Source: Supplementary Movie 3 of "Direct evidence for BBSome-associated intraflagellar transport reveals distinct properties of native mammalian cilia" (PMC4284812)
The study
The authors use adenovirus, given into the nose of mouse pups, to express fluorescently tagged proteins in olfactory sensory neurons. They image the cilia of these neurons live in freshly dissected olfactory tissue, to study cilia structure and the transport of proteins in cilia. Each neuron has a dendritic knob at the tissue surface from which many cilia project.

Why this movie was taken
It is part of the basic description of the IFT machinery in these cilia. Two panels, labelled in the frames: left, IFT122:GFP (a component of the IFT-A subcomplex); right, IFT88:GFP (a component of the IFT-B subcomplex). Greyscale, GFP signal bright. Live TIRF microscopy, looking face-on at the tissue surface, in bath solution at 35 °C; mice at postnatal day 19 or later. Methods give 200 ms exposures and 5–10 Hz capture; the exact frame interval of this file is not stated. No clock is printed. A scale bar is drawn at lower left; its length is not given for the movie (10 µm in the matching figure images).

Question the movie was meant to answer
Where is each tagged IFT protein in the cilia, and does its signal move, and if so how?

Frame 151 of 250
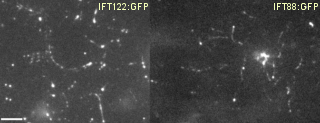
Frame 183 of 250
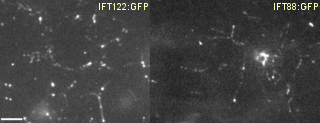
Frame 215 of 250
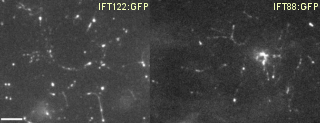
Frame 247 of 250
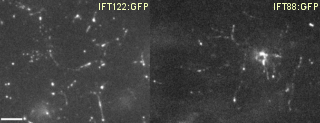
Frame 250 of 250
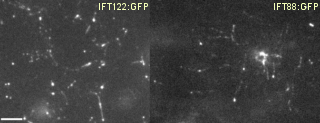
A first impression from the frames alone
A bright IFT122 packet crosses a large spot and leaves as a slow, stiff rod. Seen: a very bright lobe comes down the short process (143-185), merges with the spot (193), emerges on the opposite side (200-207), and detaches as a rod about a quarter to a third of a scale-bar long (214-250). The rod creeps only about 0.2 scale-bar lengths in the last 40 or so frames, then looks longer and dimmer at 247-250. No comparable track was obvious there before, and it is larger and more rod-like than other particles in the close-up. Inference: it could be an unusually long train, trains released together after turnaround, labelled membrane or axoneme material, or a packet on a hidden cilium passing under the spot. The late elongation suggests a packet coming apart.

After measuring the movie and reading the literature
Oversized transport particle passes a spot, then stalls
One unusually bright packet of transport protein moves along an olfactory cilium, slips past a bright spot beside its path, nearly stops, and lengthens and dims as the movie ends; the authors already report oversized and stalling particles.

Olfactory cilia carry IFT particles both ways. In the upper right of the IFT122 panel one particle is much larger than the rest, and the first reader thought it might cross, or be released from, a bright spot. This is one event, with no co-label or photobleaching, so mechanism is untested.

The sighting holds. In drift-corrected kymographs a single thick track enters at about frame 125, stalls at 145-158, passes the spot at about 180-208 and becomes a rod that nearly halts. It is the largest of 9 particles measured on the path: 1,250-1,620 units against at most 531. Its signal is similar before and after the spot, and the spot ends as bright as it began. The packet therefore most likely goes by, rather than being newly released.

The reader's claim of no earlier track is wrong. The route is visible in the first 130 frames, and at frames 1-56 an ordinary particle takes all of it. The packet passes about 2 px to one side of the spot. The simplest inference is two neighbouring cilia, one with an IFT122 accumulation. The rod is straight because the track is.

Near frames 207-217 the packet catches a slower small particle ahead and meets faint particles coming the other way. I cannot say whether they fuse. None is seen behind it afterwards, but an injection test shows that one would be near the detection limit and the other still hidden at the movie's end. The signal peak at about 215-220 fades by 233 and simple overlap would explain it.

From frame 233 the rod lengthens and dims: axial sigma goes from 1.8 to 3.9 while transverse width stays near 1.1 px, so defocus is unlikely. Against break-up, a fixed window loses about 20% of the signal and the ends barely move at fixed brightness. Break-up, local dimming, diffusion or a departing particle all remain.

The paper names these behaviours. Supplementary Fig. 3 shows and counts stalls, fusions, fissions, collisions and oversized particles, and the text suggests avalanching or snowballing. Figs 3 and 4 do not show this event. 1 of 3 other movies has a clear oversized particle, labelled with Kif17. Chlamydomonas work links stoppages to opposing collisions in a mutant and splitting to the tip.

Judgement: a real IFT122 example of rare events already reported. What is left is one oversized particle lengthening mid-cilium, cause unknown.

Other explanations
1. Trains released from the spot after turnaround: about 6%. For: in still frames the rod appears at the spot's edge. Against: the packet is followed into and past the spot, and the spot ends as bright as it began. Exchange during overlap is untested (needs photobleaching).

2. Membrane, axoneme fragment or debris outside a cilium: about 4%. For: rod shape, slow creep. Against: it lies on a track with earlier two-way IFT and moves at 0.17-0.25 px/frame between stalls. Untested: no co-label.

3. Lobe and rod are different particles on crossing cilia: about 2%. Against: continuity and similar signal.

Rivals for the late lengthening only:
4. Local tilt or dimming in the evanescent field: about 20%. For: the fixed-window signal falls about 20% from 235 to 250 and the ends barely move at fixed brightness. Against: half-maximum length and sigma rise while transverse width is constant.
5. Free diffusion after detachment: about 15%. Variance accelerates after frame 242; too few frames.
6. An opposing particle leaving the rear: about 15%. The second one would be expected at S about 21-22 by the end, just behind the rod's rear.

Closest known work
Nearest: PMC4284812 (opened; source paper). Same tissue and method; oversized particles, stalls, fusions, fissions and opposing collisions are all classified. What is left: one IFT122 example in which an oversized particle stalls and lengthens.

PMC11770126 (passages read): in Chlamydomonas lacking tubulin detyrosination, all stoppages coincide with crossings of opposite trains. Differs: alga, mutant, ordinary trains.

PMC5662288 (passages read): Chlamydomonas trains split and mix at the tip; pauses before the tip very rare. Differs: place and organism.

PMC11643619 (passages read): larger IFT particles in longer zebrafish cilia. Differs: population sizes, no such event.

PMC4519114 (search listing only): electron microscopy of Chlamydomonas trains.

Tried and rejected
- Release from the spot as the main reading: continuity and unchanged final spot brightness.
- Defocus as the cause of lengthening: transverse width constant.
- 'Signal is conserved during lengthening': withdrawn; two methods disagree.
- 'Most of the creep is before frame 222': corrected to about half.
- 'Opposing particles end at the packet, so fused': downgraded after the injection test showed little power.
- 'Two opposing particles meet it': corrected; one of the objects ahead was a slower particle moving the same way.
- 'Only one pool outscores it': corrected; that holds only while spot light is included.
- One automatic track jumped to the spot ('down small') and was discarded.
- Automatic search in other movies: not validated, not used as evidence of absence.
- Speeds in µm/s not computed: frame interval and bar length are not given for the file.

